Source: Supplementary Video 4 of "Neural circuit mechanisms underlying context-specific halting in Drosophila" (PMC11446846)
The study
The authors ask how neurons that make adult Drosophila halt interact with the neurons that control walking, using connectome-based models, optogenetics, leg tracking and calcium imaging.

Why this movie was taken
BDN2, a descending neuron (brain to ventral nerve cord), was picked from the model for further tests. A tethered adult female (BDN2-Gal4>Act88F:Rpr; UAS-GCaMP6f; tdTomato) stands on an air-supported ball, free to walk spontaneously, with its nerve cord exposed for two-photon imaging. Left: side view of the fly. Middle: GCaMP6f channel only (brighter when calcium rises), in false colour from dark blue (low) to yellow-white (high); arrowheads mark the right and left BDN2 axons (the caption once says "BRK axons", apparently a slip). Right: translational velocity (mm/s) against time, with a red moving bar marking the current moment. The three panels are synchronized. The time axis runs for about 29 s; BDN2 imaging was at 6 volumes per second. No scale bar.

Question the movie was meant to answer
Does calcium in the left and right BDN2 axons vary over time, and does it have any relation to the fly's movement?

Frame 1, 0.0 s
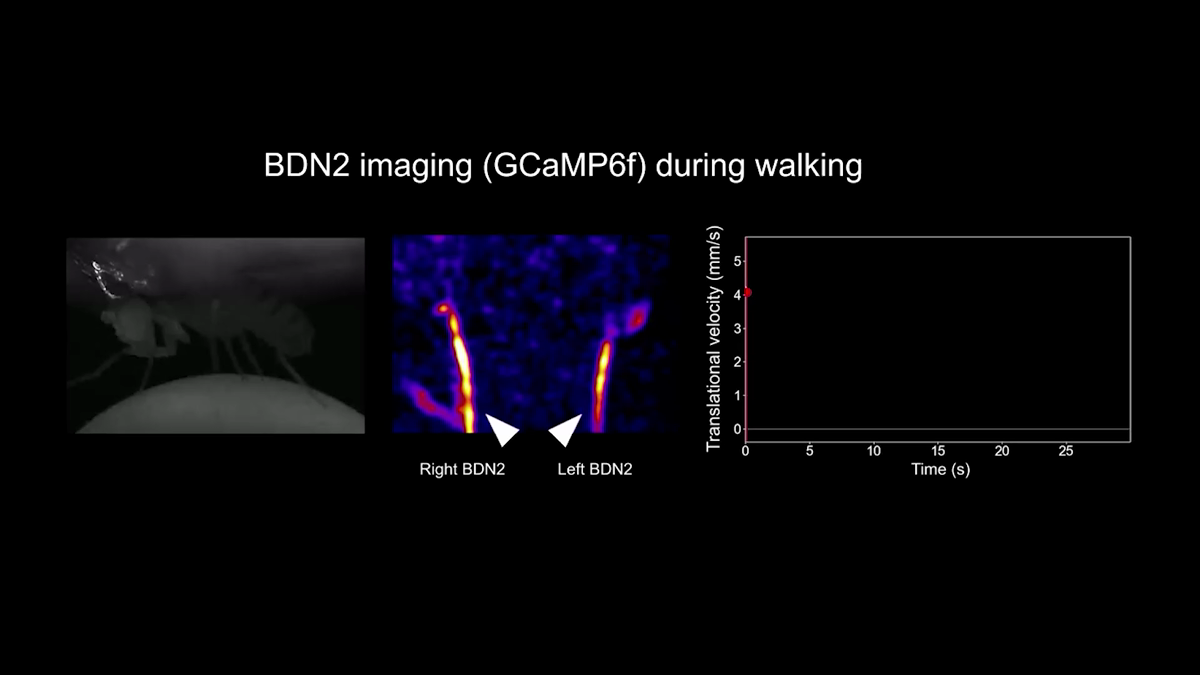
BDN2 is a left-right pair of descending neurons whose axons carry commands from the brain into the ventral nerve cord, where local circuits and motor neurons turn them into coordinated leg stepping. When such an axon fires, voltage-gated channels admit calcium, GCaMP6f binds it and fluoresces more. The signal therefore follows spiking indirectly, smoothed over hundreds of milliseconds and sampled six times a second, too coarse to resolve single spikes. The Act88F:Rpr background kills the indirect flight muscles, probably clearing access to the cord while sparing the legs. The experiment asks whether BDN2 activity rises and falls with spontaneous walking, as expected if it helps drive locomotion, and whether the two sides act together.

The fly begins in motion: its ball-measured translational velocity is about 4 mm/s, although a single still cannot show its stepping. Both axons already give strong GCaMP6f signal against a dim background, consistent with active BDN2 during walking. The right axon is brighter and visible over a longer stretch, but unequal expression or focal depth could explain that as easily as unequal firing. With no resting baseline yet, this brightness cannot be called elevated; the test is whether it falls when the fly slows.

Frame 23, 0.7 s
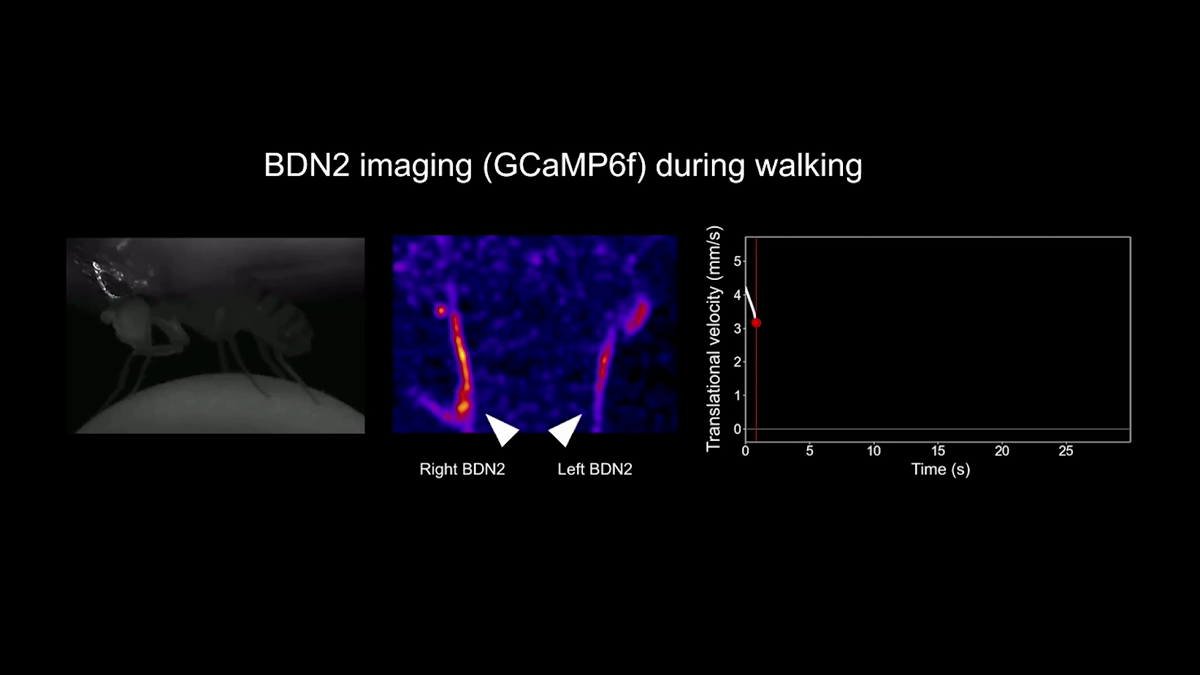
BDN2 calcium falls on both sides as the fly stops stepping, as expected if the pair drives forward walking and its firing is easing off. The legs step until about 0.5 s and then hold one posture. GCaMP6f in both axons starts to drop from about 0.2-0.3 s, while the legs are still moving, and is roughly halfway down when they stop. When spiking slows, less calcium enters, pumps and exchangers clear what is there, and the indicator releases its calcium. In other preparations GCaMP6f decays over a few hundred milliseconds, so the decline could mean fewer spikes rather than complete silence, and firing probably eased before the dimming.

The plotted speed still reads over 3 mm/s with the legs already still. Planted feet should not let the ball roll on at that rate, so the speed trace probably trails the legs through smoothing. The similar timing on the two sides suggests shared input, and both axons keep their course while the lateral processes stay visible, which argues against simple loss of focus.

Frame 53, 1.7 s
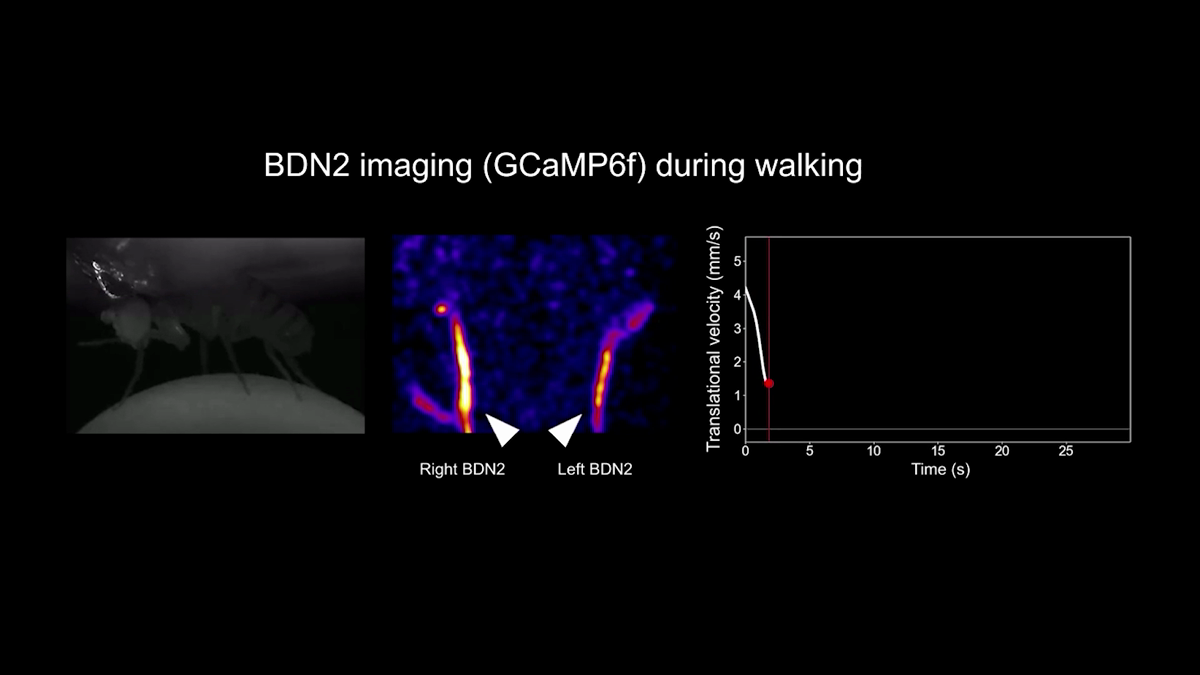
BDN2 calcium rebounds on both sides as the legs start stepping again after a pause of about 0.6 s. The fly stands in one posture until about 1.1 s, then a front leg reaches forward and all legs resume. GCaMP6f recovers strongly in both axons by 1.3 s and keeps rising to 1.7 s, strongest on the right, so renewed shared drive to the pair accompanies the new steps. The plotted speed meanwhile falls from about 3.2 to 1.35 mm/s; with the legs already walking, this is the pause appearing late in a smoothed trace, not high BDN2 activity in a slow fly.

Tissue motion distorts the lowest samples, near 0.9-1.1 s: the right axon takes a different, longer course, and at 0.9 s the bead and side branch fade with it. The depth of that minimum, and whether calcium or legs restarted first, are therefore uncertain. The dimming before it, seen while both axons kept their normal outline, still fits reduced firing.

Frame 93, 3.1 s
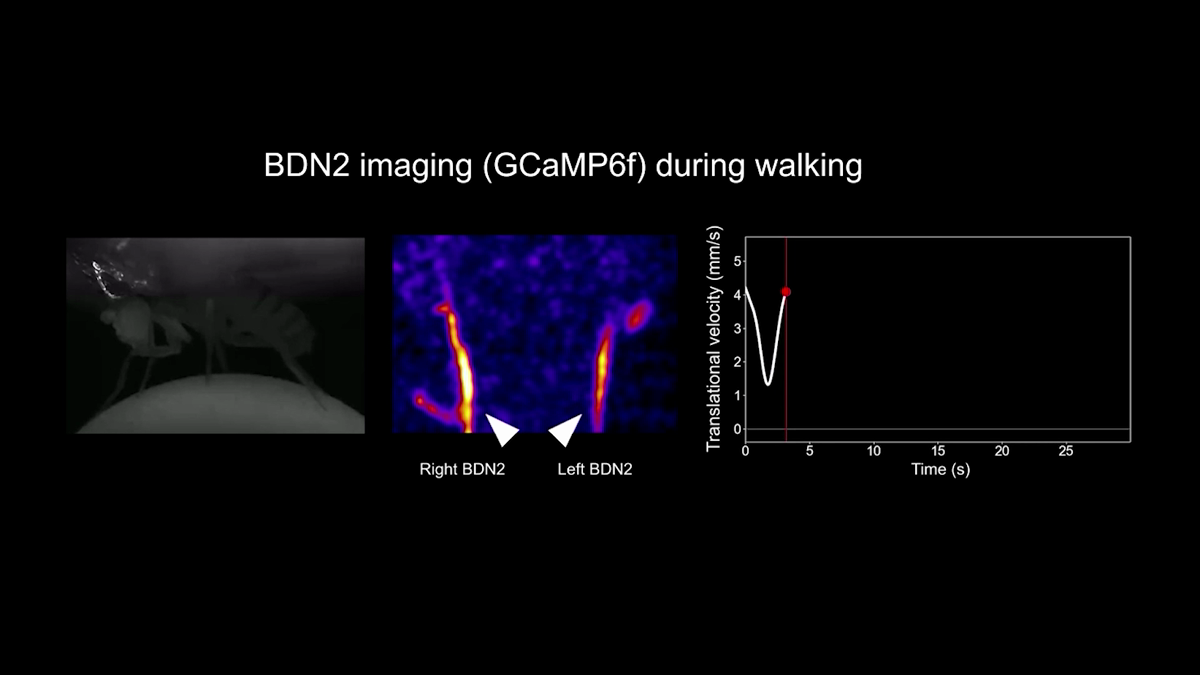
BDN2 stays active on both sides while the fly walks without a break, as expected if its firing sustains forward drive to the leg circuits. The legs step throughout, and GCaMP6f holds a plateau: the right axon is near display saturation, and the left brightens until about 2.4 s and then stays level. Plotted speed triples, from about 1.35 to 4.1 mm/s, without a matching climb in calcium. Because stepping had already resumed at about 1.1 s, this late climb mostly reflects the smoothed speed trace catching up, so it gives no evidence that BDN2 leads movement by a second or that leg mechanics delay it.

BDN2 may thus act as a maintained "keep walking" signal. Graded firing could be hidden on the right, where the axon's core saturates. The bead-like spot and side branch beside the right axon vary from moment to moment, probably through small tissue shifts during stepping, so they are weak evidence for local calcium changes.

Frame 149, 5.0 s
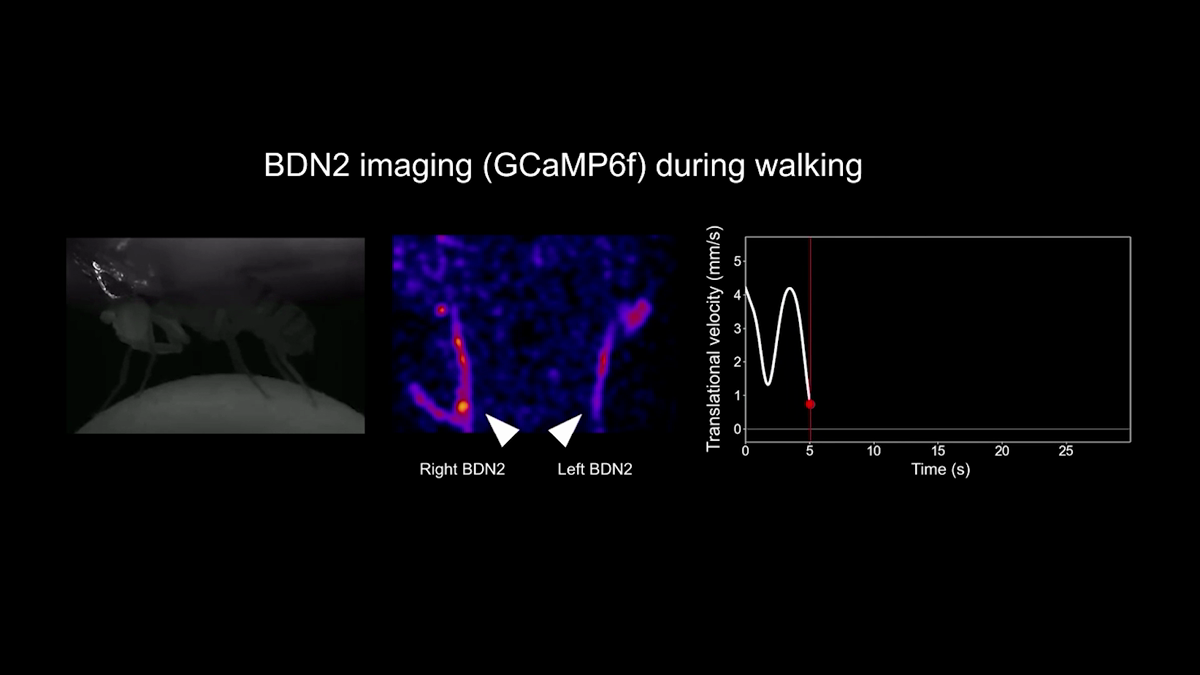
BDN2 activity drops on both sides as the fly stops stepping, consistent with the withdrawal of a shared forward-walking command. The legs step until about 4.1 s and then hold still to the end of the interval. GCaMP6f starts to dim by 3.7 s, is about halfway down just before the legs stop, and then declines more slowly. Calcium thus begins to fall a few tenths of a second before the last step. Because GCaMP6f itself decays slowly, firing probably eased earlier still, so the drive appears to fade before the legs halt, within the limits of six volumes per second.

Plotted speed peaks near 4.2 mm/s at 3.4 s and is still about 3.5 mm/s when the legs stop, reaching 0.75 mm/s only at 5.0 s. As at the first pause, it trails the legs, so the long gap between calcium and speed is not a delay in the fly's motor system.

Both axons keep their course as they dim, while the bead beside the right axon and the process beside the left remain visible and fluctuate, so reduced firing explains this better than lost focus.

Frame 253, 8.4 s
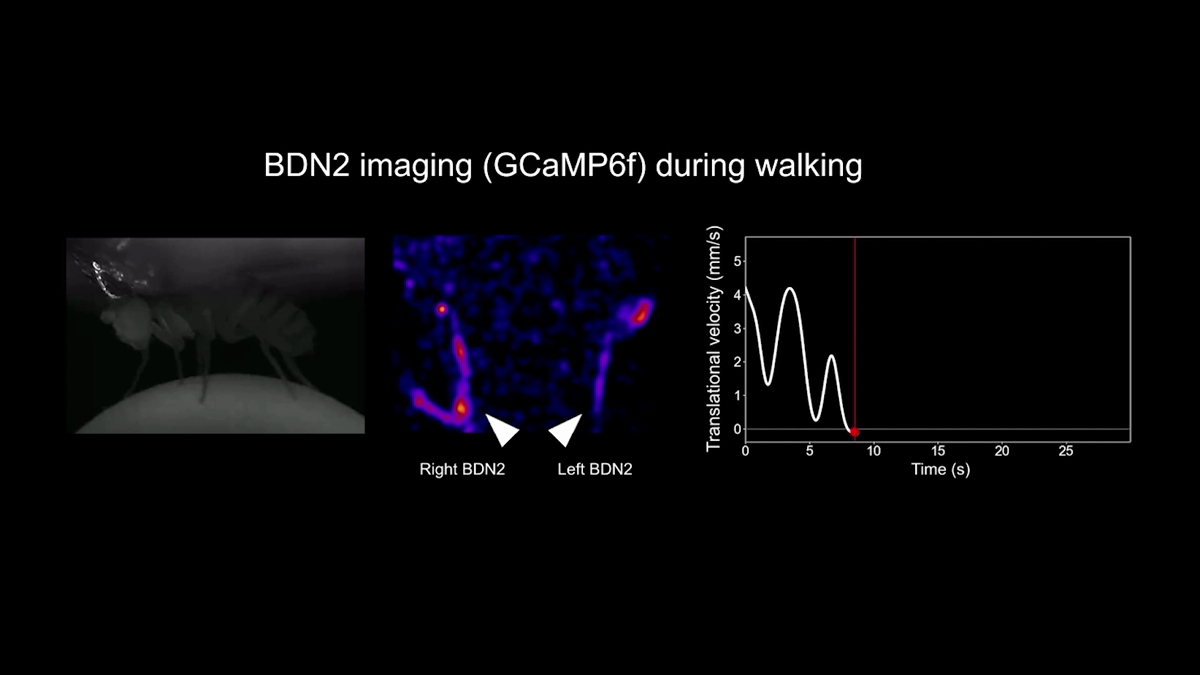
BDN2 fires a short bout on both sides, matched by a short bout of stepping, and then falls quiet as the fly stands still. The legs stay still until about 5.5 s, step for just under a second and stop at 6.5 s. Both axons begin to brighten as the legs start, are brightest at about 5.8 s and have lost about half of that rise when the legs stop. Drive again seems to wane before the last step. This activation is briefer and weaker than the one around 2-4 s.

Plotted speed peaks at only about 2.2 mm/s, and not until 6.7 s, when the legs are already still. It falls to about zero by 7.9 s and dips slightly below zero at 8.4 s with no leg movement. The small peak may reflect the smoothing of a short bout as much as slower steps.

The quiet stretch gives the first long resting baseline: both axons are dim but visible, so the early signal was indeed elevated. The remaining glow could be resting GCaMP6f fluorescence or low firing. The process beside the left axon stays bright, so it does not follow the axon closely and may belong to another cell.

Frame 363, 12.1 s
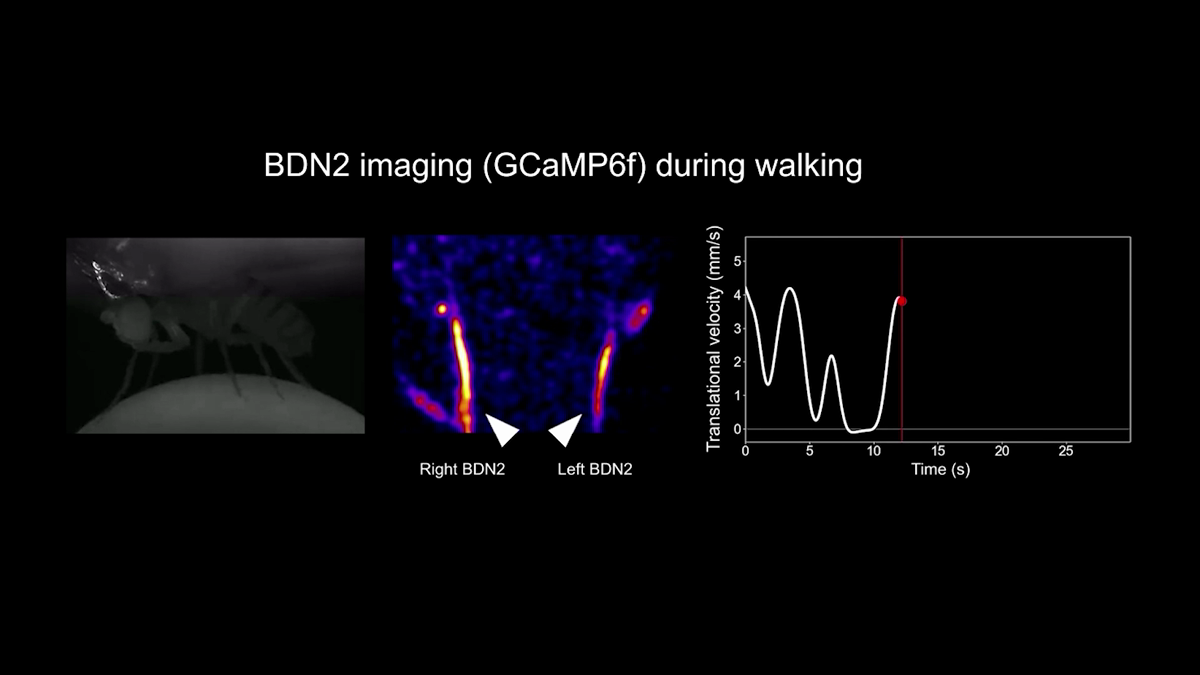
BDN2 restarts from rest on both sides as the fly begins to walk, a clean pairing of this neuron's activity with a walking bout. Both axons stay dim while the legs hold still through 10.1 s. At about 10.25 s the legs start stepping, a front leg soon reaching forward, and GCaMP6f begins to rise within the same imaging sample, so the onsets cannot be ordered. Stepping is vigorous from the start, whereas calcium builds for over a second: the right axon is near saturation in places by 10.7-10.9 s, and the left brightens more gradually to a maximum near 11.8 s. A rising spike rate or calcium accumulating under steady firing could both give this ramp; the left's slower look may reflect saturation of the right or weaker expression.

Plotted speed, about 0.3 mm/s at 10.3 s and nearly 4 mm/s at 11.9 s, trails the legs as before, so calcium's apparent lead over it is not informative.

The bead beside the right axon briefly appears joined to it near 11.6 s, so it may be part of BDN2 or merely overlap it. The process beside the left axon does not brighten in step, arguing against a general rise in signal.

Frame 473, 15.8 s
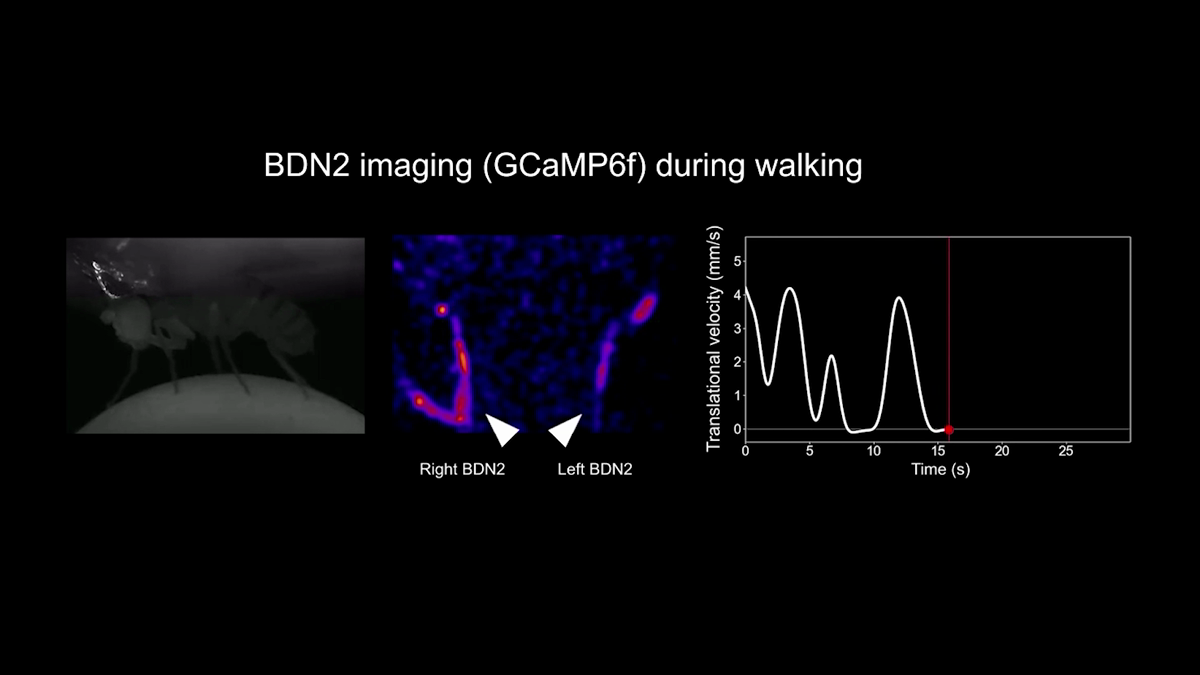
BDN2 falls quiet on both sides as the fly stops walking, and then stays quiet when a hind leg moves without walking. Both axons dim from about 12.2 s, and the legs pause briefly near 12.5 s, make their last steps and stop at about 13.0 s, when most of the brightness is gone. Calcium settles to its resting level over the next half second. Plotted speed, still about 2.4 mm/s when the legs stop, reaches zero only around 14.5 s.

At about 14.1 s a hind leg swings back off the ball and the other legs shift to a new stance, yet both axons stay at rest. BDN2 activity therefore seems tied to walking rather than to any leg movement, although one brief event is thin evidence and a very short burst could escape six samples per second.

The pair probably loses excitation or is inhibited by halting neurons upstream; the movie cannot separate these, nor exclude a brake acting within the cord. The bead beside the right axon stays bright as the axon dims, and the lower side branch brightens from about 13.8 s for more than a second, so the axonal dimming is not a general loss of signal.

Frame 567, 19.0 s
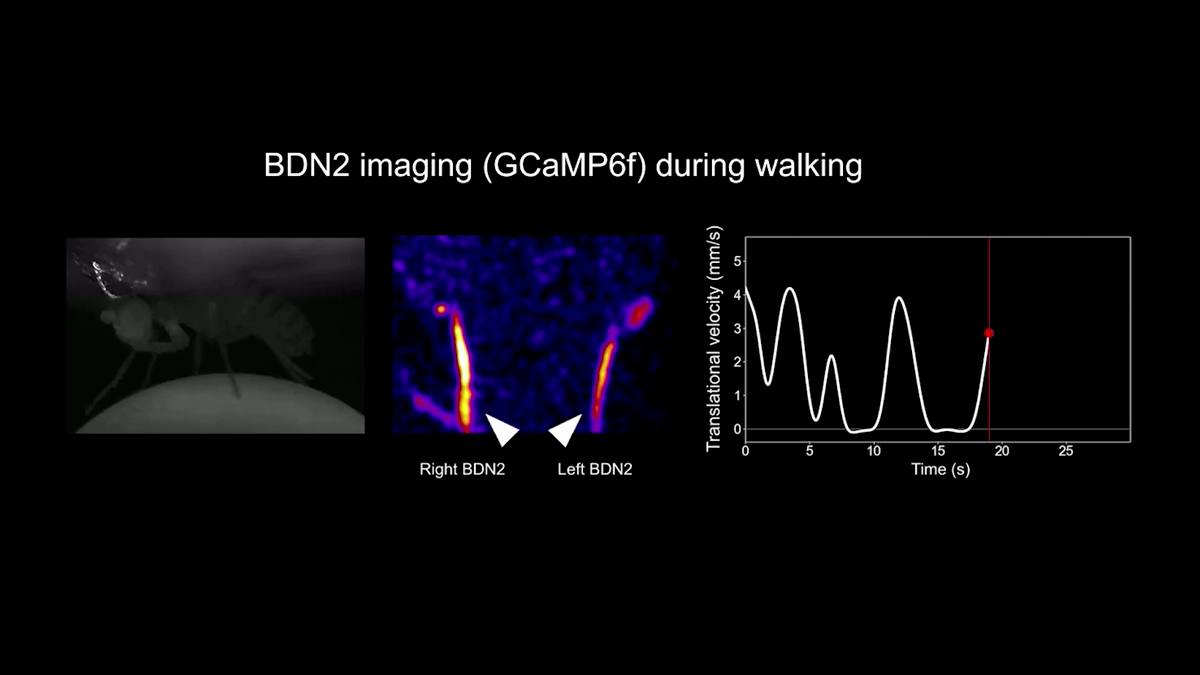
BDN2 switches on again on both sides as the fly goes from standing still to walking, the second clean start from rest. Until about 17.6 s the legs hold one posture and both axons stay near their resting level, so low calcium persists through true immobility. Stepping starts at about 17.7 s and GCaMP6f rises in both axons within the same sample or so; the onsets still cannot be ordered. Calcium then builds for about a second although the legs step briskly from the start, with the right axon saturating and the left growing brighter until about 19.0 s. This ramp repeats the one seen at the previous start and probably reflects a rising spike rate, or steady firing summed by GCaMP6f, under drive shared by the pair.

Plotted speed is only about 0.2 mm/s when stepping begins and 2.9 mm/s at 19.0 s, again trailing the legs by roughly half a second.

The bead beside the right axon shows no comparable sustained rise, and the lower side branch is dimmer as the bout begins, so neither follows the axon; a focal shift could explain the branch.

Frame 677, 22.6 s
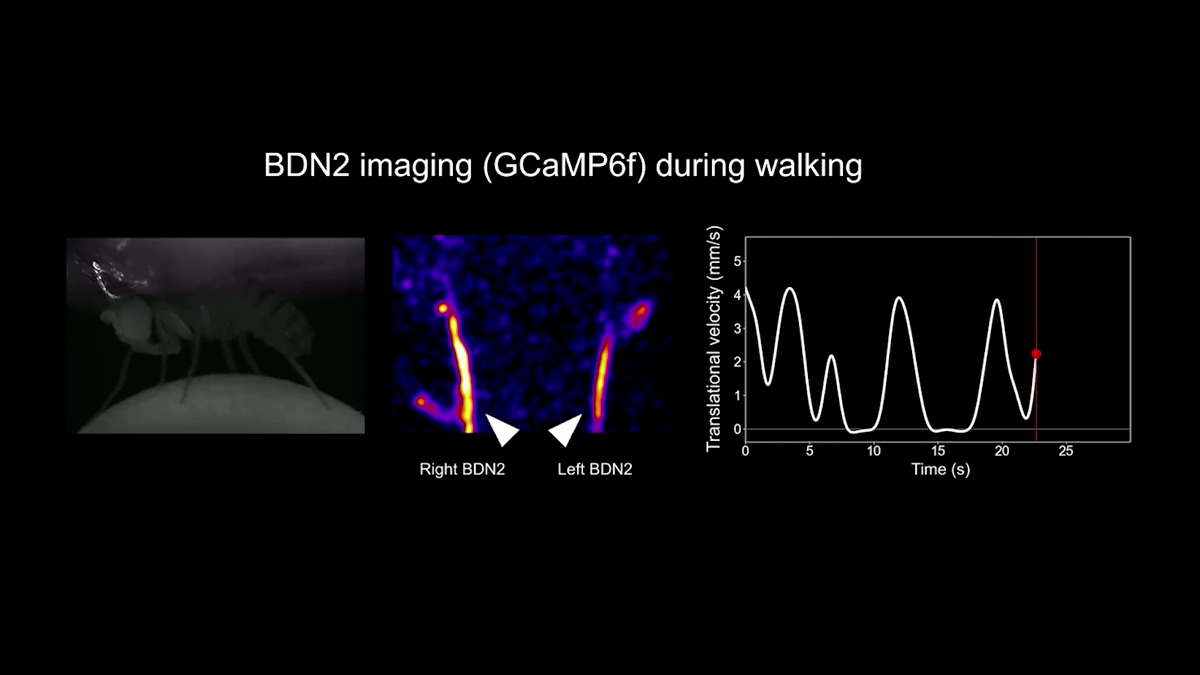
BDN2 activity follows two breaks in walking on both sides, a brief one and a longer one. The legs pause for about 0.3 s near 19.4-19.8 s, and both axons dim from 19.1 s to a dip at about 19.6 s. They brighten again by 19.9-20.0 s as steps resume. Calcium then declines through 20.2 s and the legs stop at about 20.6 s; both axons stay near rest until stepping restarts at about 22.0 s, when they brighten within a sample and saturate on the right by 22.6 s.

Plotted speed shows only a single peak near 3.85 mm/s at 19.6 s, so its smoothing has swallowed the brief pause. The calcium dip at peak speed is therefore not evidence that BDN2 fires mainly during acceleration: it marks the pause itself. Speed reaches its own minimum, about 0.3 mm/s, at 21.8-21.9 s, just as the legs are about to move again. That the axons resolve so short a break suggests that BDN2 firing is switched rapidly with stepping.

The right axon looks broader and shorter at 22.0 s, so tissue motion may distort that sample, but the left brightens too. The bead stays bright during the long dim period, so it does not track the axon.

